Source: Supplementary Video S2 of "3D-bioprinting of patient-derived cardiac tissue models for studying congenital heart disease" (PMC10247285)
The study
The authors make cardiomyocytes from human induced pluripotent stem cells, print them in a laminin-521-based hydrogel, and follow the printed tissue in culture for up to 30 days by video, immunostaining and gene expression.

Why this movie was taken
It is a microscopic view of one construct, accompanying the choice of bioink and crosslinking. The cells are wildtype, from a healthy female relative of a patient with hypoplastic left heart syndrome. The bioink is GelXA Laminink-521 (gelatin, alginate, xanthan gum, laminins), set with brief ultraviolet light and calcium chloride. Constructs were designed as 4 x 4 x 0.6 mm. Single panel, light microscopy at a stated 40x; no fluorescent marker is described, so colours report no specific molecule. The paper does not name the darker and paler regions. Day after printing, frame interval and duration are not given for this movie; there is no clock or scale bar.

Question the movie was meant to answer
Does the printed construct change or move during the recording and, if so, where, how and with what timing?

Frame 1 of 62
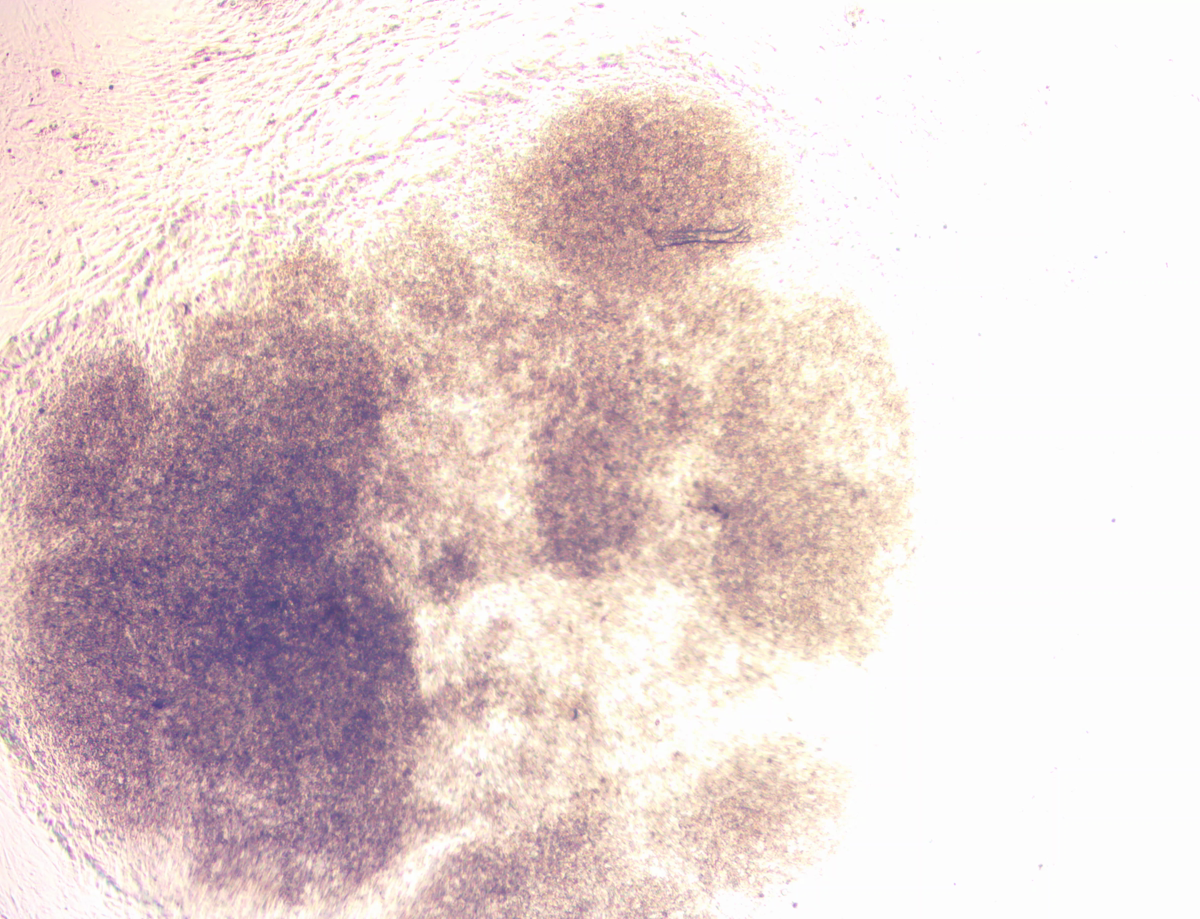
This is a printed piece of human heart muscle: cardiomyocytes made from a healthy donor's iPSCs, held in a gel of gelatin, alginate and xanthan gum carrying laminin-521, the matrix protein their integrins can grip. In such cells generally, an action potential opens L-type calcium channels, calcium released from the sarcoplasmic reticulum lets myosin pull on actin, and the tissue relaxes as SERCA pumps calcium back. Gap junctions pass the excitation between touching cells, so a connected patch can beat as one, often without outside pacing. The movie asks whether this construct moves, and whether its parts move together.

The tissue is unevenly packed. It forms several lobes, one broad and very dense, others thinner, joined by paler bridges. With no label, darkness reflects how much light is absorbed or scattered, so the dense lobes are probably thick cell aggregates and the pale areas thinner tissue or cell-poor gel, though gel thickness could contribute. Along one flank, a finely streaked layer curves around the mass, perhaps elongated cells spreading outward or aligned under tension, or wrinkled gel. The bridges matter: if they contain coupled muscle, they could carry excitation between lobes; if only gel, they would transmit just passive pull. The grain of the free-edge lobe, the lower dense lobe and the pale tissue between them is drawn into short streaks, so the tissue may already be moving during this exposure; one frame cannot show which way.

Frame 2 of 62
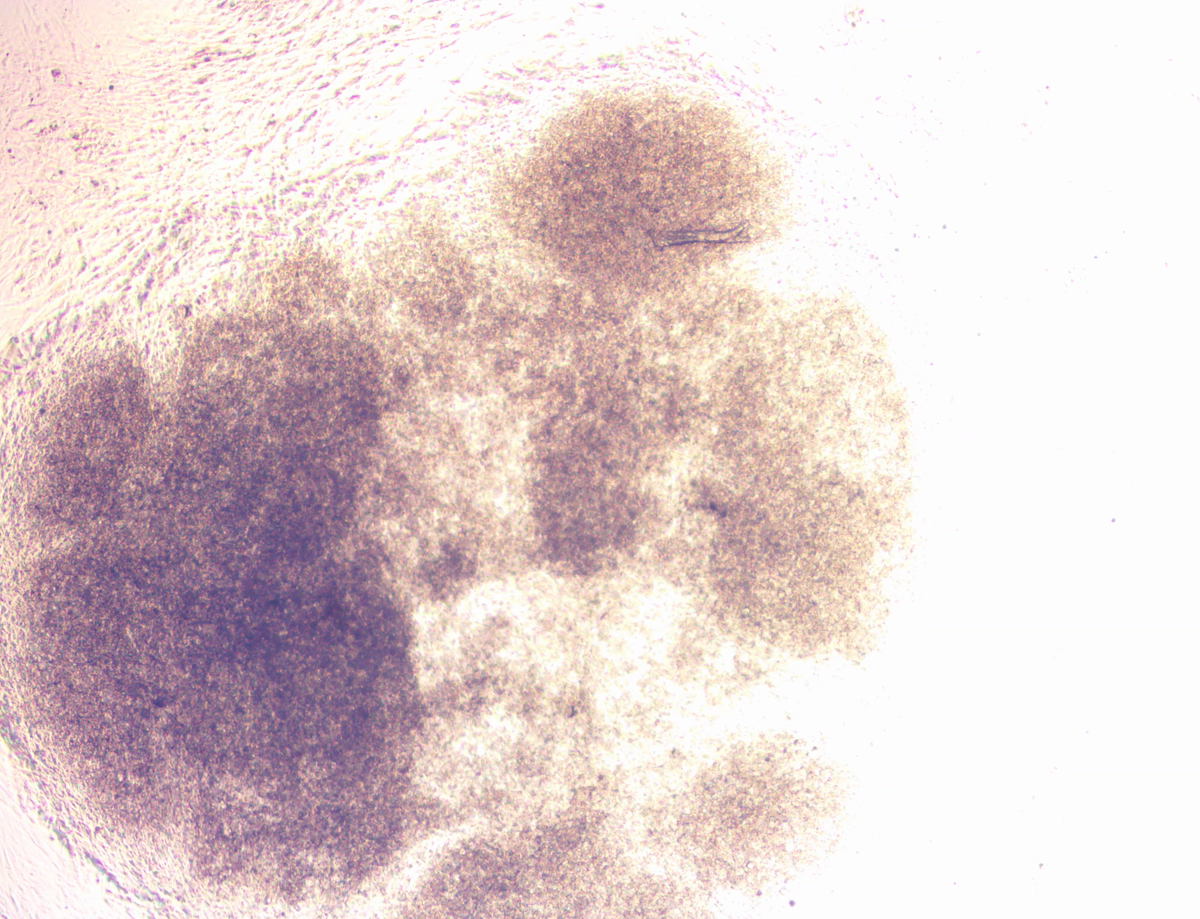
The construct is probably finishing a contraction that was under way when recording began. Between the two frames the free-edge clump and the small lower lobe move inward and the lower dense lobe moves up toward the centre, while the dense lobe's shoulder hardly shifts; specks outside barely move. Tissue closing in from several sides is what cardiomyocytes shortening against a shared matrix would do, and recoil during relaxation would more naturally spread the lobes.

The shoulder had apparently already arrived, while the lower tissue and free edge were still travelling. That suggests the parts do not move at exactly the same moment, though a camera that reads its lines in sequence could add to the impression. The grain that was streaked in the first frame is now largely crisp, so the stroke has nearly stopped. The pale bridges moved too, but they may be pulled passively by muscle elsewhere. The streaked flank layer persists in the sharper frame, so it is probably real structure rather than motion blur.

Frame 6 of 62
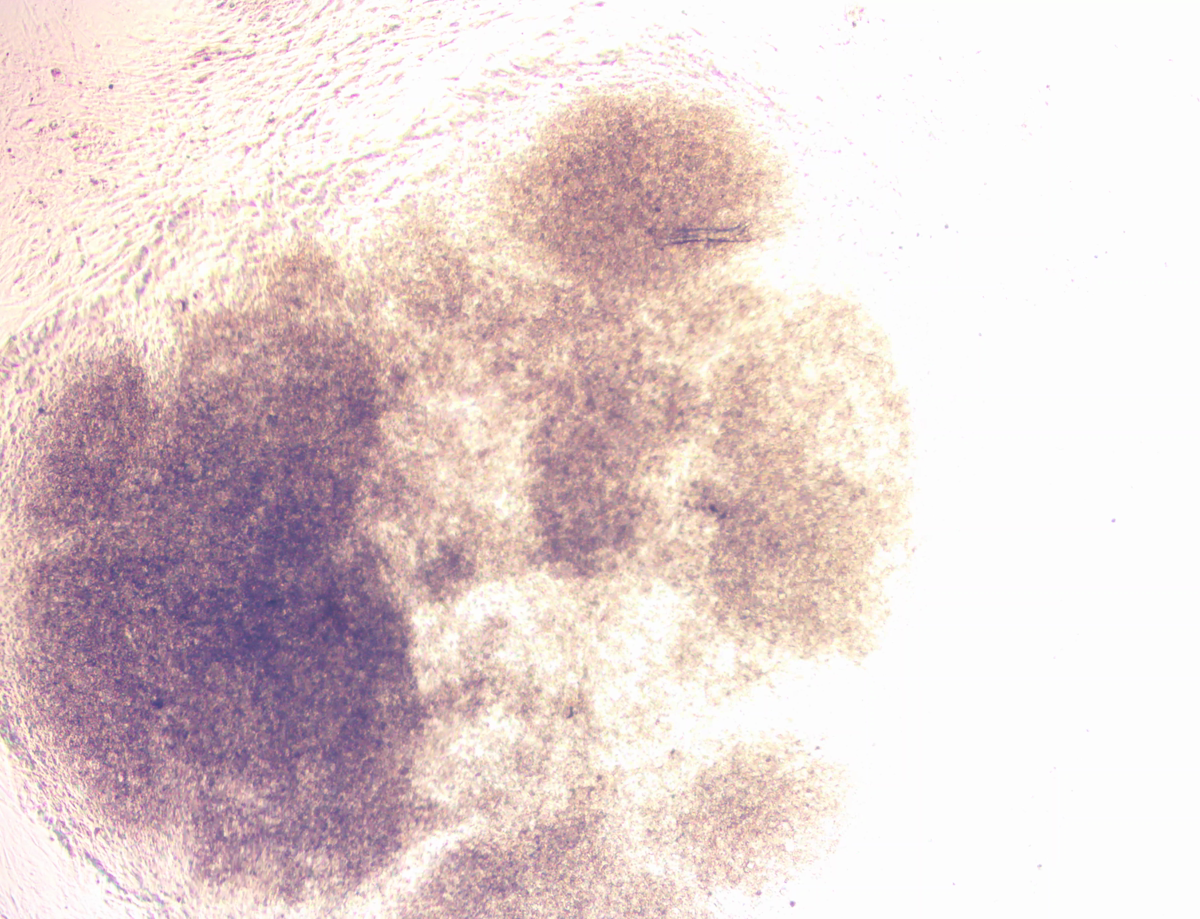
The muscle has held its contraction briefly and is now releasing it. Lobes stayed in their inward position with crisp grain, then the flank layer edged outward one frame ago, and in this frame the flank layer, the dense lobe's shoulder and its lower end have moved well back from the centre with smeared grain. The fibre in the round lobe is moving out as well, while specks outside the construct hardly shift. Probably SERCA and sodium-calcium exchange have lowered calcium enough for crossbridges to detach, so strained gel and cells recoil.

Release is uneven. The flank and lower dense lobe have covered about half of their outward travel, but the free-edge lobe has only just started and the small lower lobe has scarcely moved. Meanwhile the pale central tissue is drawn away from the flank, in a direction of its own, as expected if one side lets go while another still pulls. Later relaxation at the free edge or a softer mechanical path there could explain the delay.

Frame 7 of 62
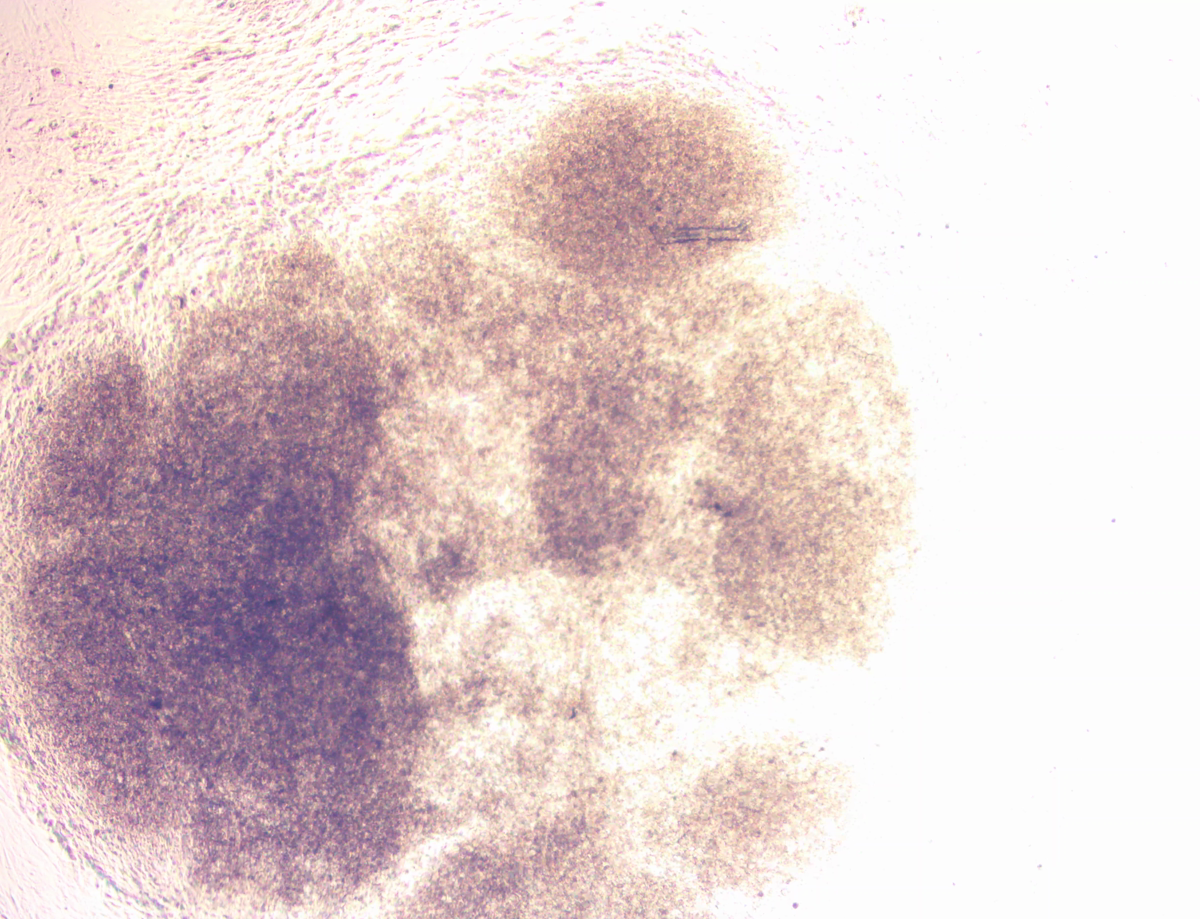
The construct has completed most of its relaxation. The smeared grain is crisp again, and the free-edge clump, the small lower lobe, the dense shoulder and the flank layer all lie farther from the centre than one frame ago, while outside specks stay nearly put. The free-edge lobe makes its largest step here, so it catches up with the flank and dense lobe that let go first. Falling calcium and detaching crossbridges would allow this, with the gel and stretched cells supplying the return.

The dense lobe takes part fully: its shoulder and lower end move by amounts comparable with the thinner lobes, so its greater thickness does not hold it still. Because neighbouring lobes move apart in different directions, the construct is expanding from a shared centre rather than sliding as one piece. Some outward travel may remain, since the free edge and small lower lobe were still moving when this frame was taken.

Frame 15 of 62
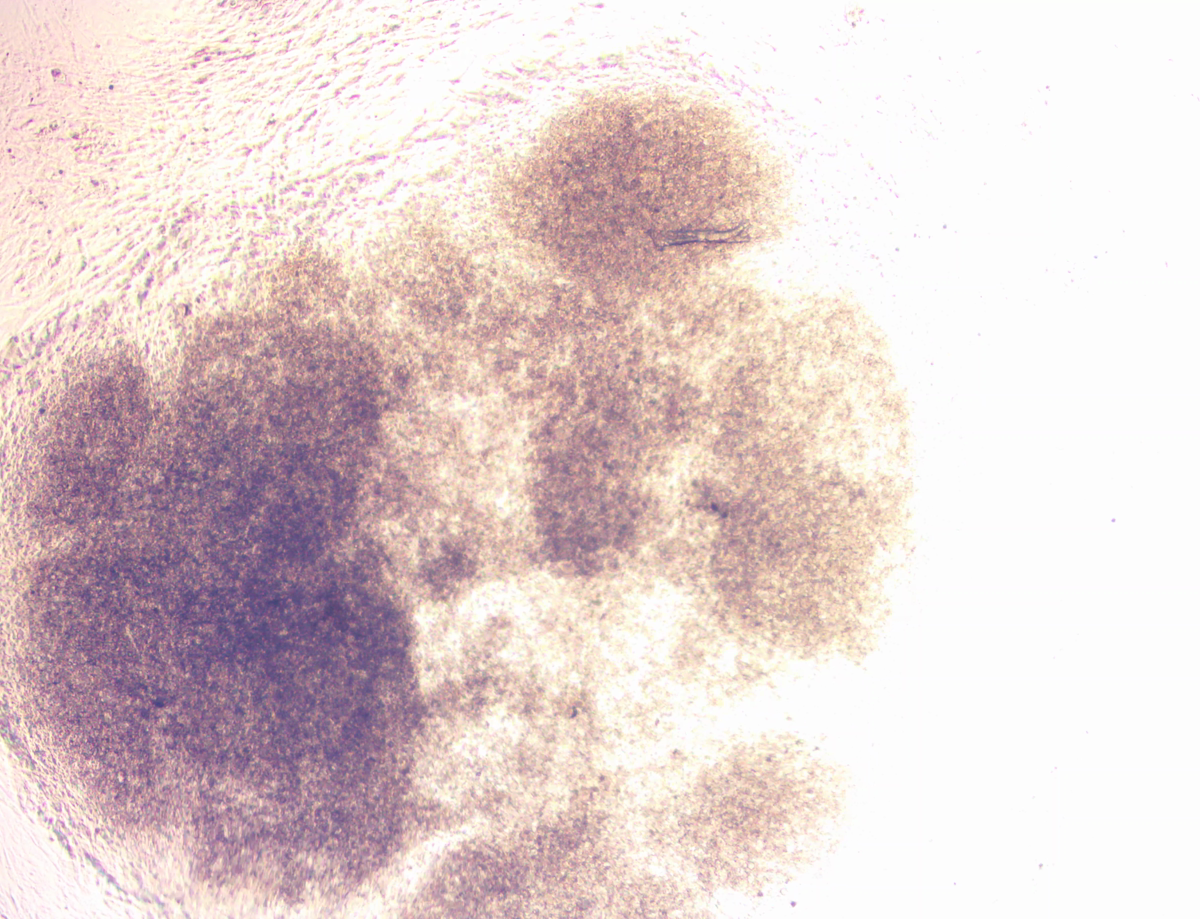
After a rest, the heart muscle has contracted again, most of the way within about two frames. In the rest, the last few percent of the outward travel faded slowly over several frames. Then the flank layer, shoulder and round lobe began to move inward one frame ago, and now the fibre in the round lobe, the free-edge clump and the dense shoulder have all moved toward the centre, while outside specks hardly shift. Convergence from several sides fits cardiomyocytes shortening against a shared matrix, with calcium high and crossbridges engaged. The free-edge lobe is among the most mobile parts.

The stroke starts on the flank side. That side is nearly fully shortened, whereas the lower dense lobe and the pale tissue beneath the centre have covered only about half of their travel and still streak. A fixed line-by-line camera delay is a poor explanation, because in the preceding release the lower dense lobe moved together with the shoulder. Later activation or slower shortening there is more likely. Pacemaker site and conduction remain unresolved.

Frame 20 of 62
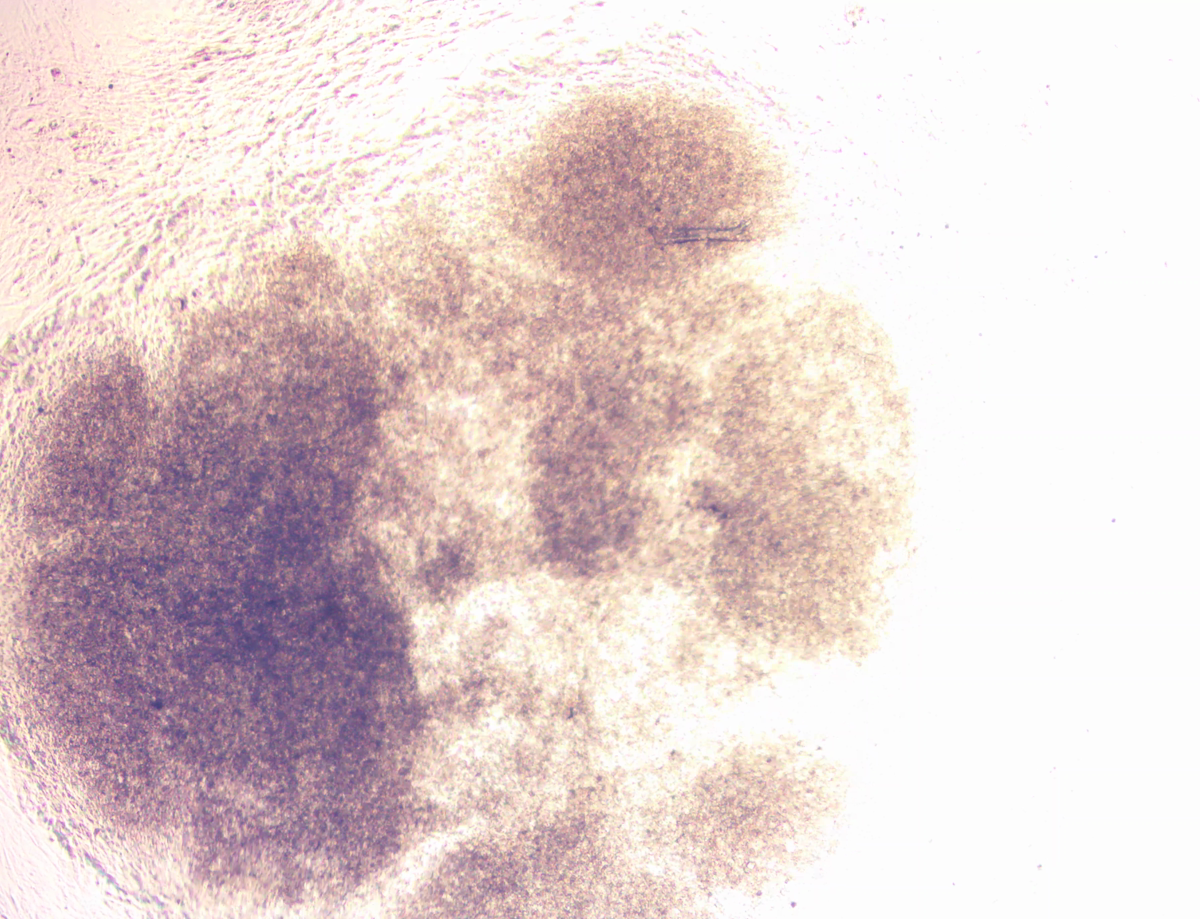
The heart muscle has reached full contraction and is now about halfway through relaxing. After the previous note's frame, the lower tissue finished its inward travel and the construct stayed fully shortened only briefly. The flank layer and shoulder began to slip outward one frame ago, while the free edge was still fully drawn in. In this frame the grain smears widely, the fibre in the round lobe has moved outward and straightened, and the lower dense lobe has returned most of the way. Outside specks stay nearly put.

Probably calcium is falling as SERCA pumps it back, so crossbridges detach and stretched matrix recoils. The order repeats the earlier release: flank and dense lobe first, free-edge lobe and small lower lobe last, with the pale central tissue again drawn away from the flank. The lower dense lobe, late in contracting, is early in relaxing, so it spends less time shortened than its neighbours.

This outward stroke comes 14 frames after the last one, suggesting a rhythm set by spontaneous pacemaking, though two releases cannot establish regularity.

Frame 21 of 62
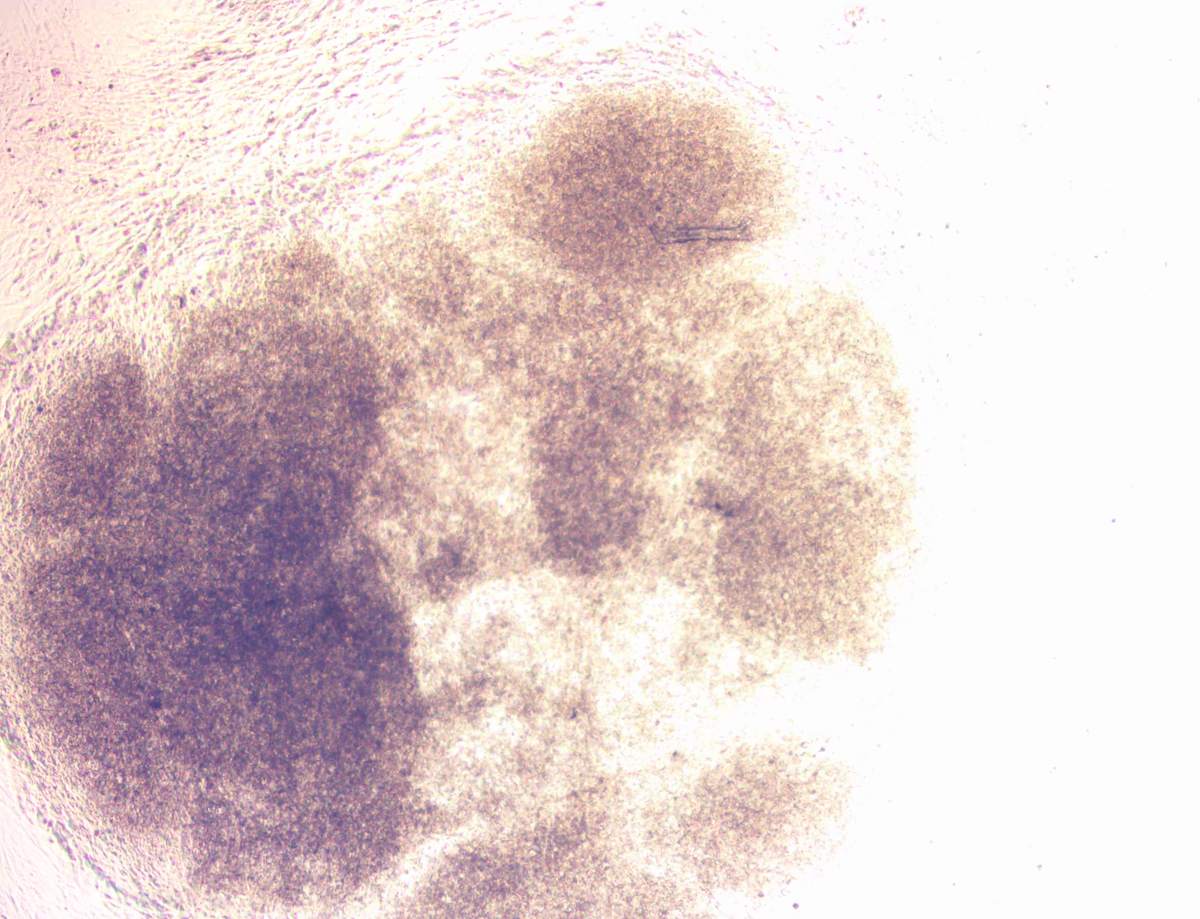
The muscle has completed most of its release, with roughly a tenth of the outward travel still to go. The grain smeared through the central column and free-edge lobe one frame ago is crisp again. The free-edge clump and small lower lobe have made their largest outward step, the fibre in the round lobe has moved a smaller distance outward, and the lower dense lobe is already home. Outside specks stay nearly put. Counting from the first slip of the flank layer, this fast phase took about three frames, slower than the inward stroke, as relaxation of heart muscle often is.

Relaxation still fits best: as cytosolic calcium falls and crossbridges detach, stretched gel and cells spring back.

The round lobe is again ahead of the free-edge lobe. Camera readout cannot account for the whole order, because the lower dense lobe and the small lower lobe lie on the same image lines yet relax almost a frame apart. Later relaxation at the free edge, or a longer and softer path for passive recoil, remains possible.

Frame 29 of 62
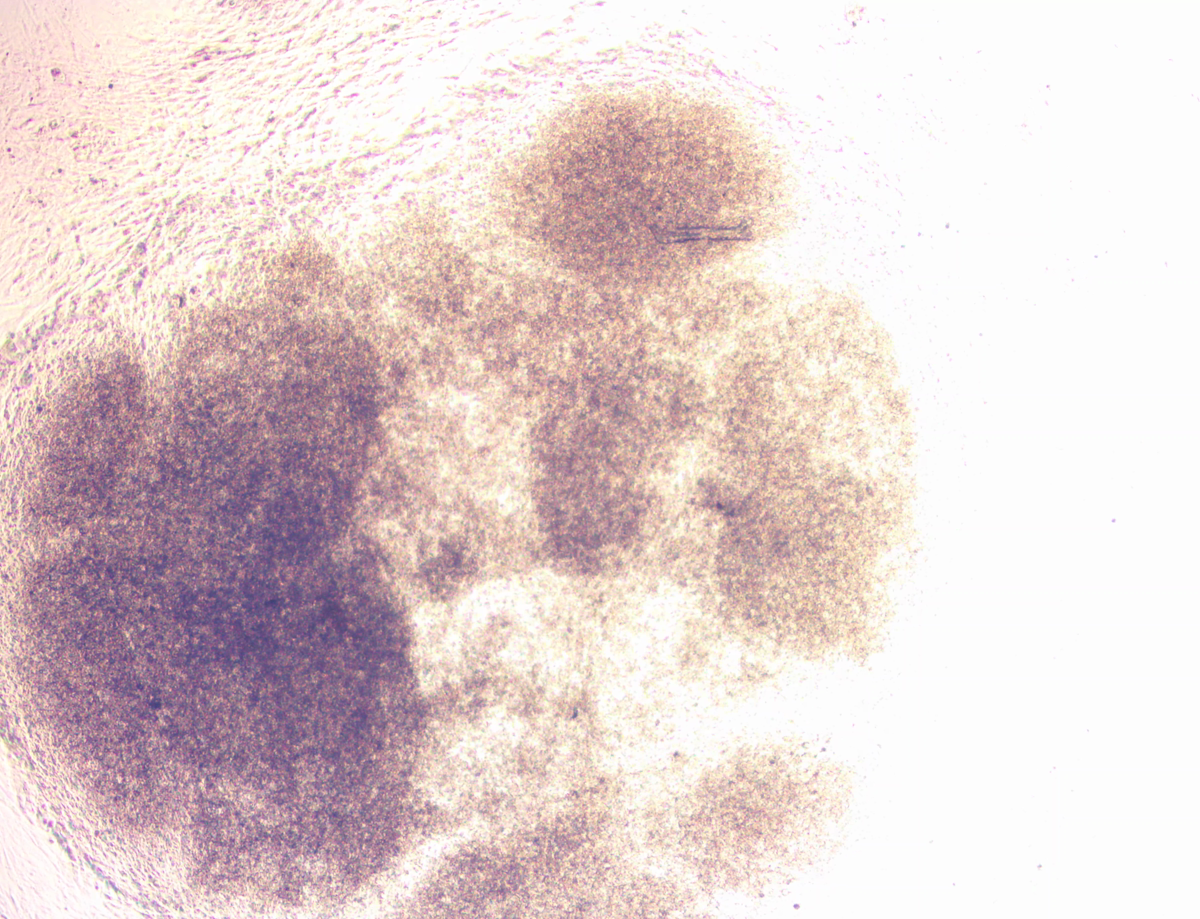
The construct rests, probably in diastole, after creeping through the last few percent of its return. At first the landmarks on every side still drifted outward, by steps that shrank from frame to frame until none could be seen; the grain stayed crisp throughout. So the return has two phases, a fast recoil and a slow tail. In sheets of such cells, relaxation also has fast and slow phases, linked to calcium removal by SERCA and sodium-calcium exchange (PMC7511828). A viscoelastic gel settling after the pull would look the same here.

Diastole can be mechanically still yet electrically active. Stem-cell-derived cardiomyocytes generally carry little inward-rectifier potassium current but do carry pacemaker current, so their resting potential is unstable and can fire spontaneously (PMC5782795). Label-free images cannot show this.

The earlier rest had ended by this point, so this one is longer and the beat interval may vary a little.

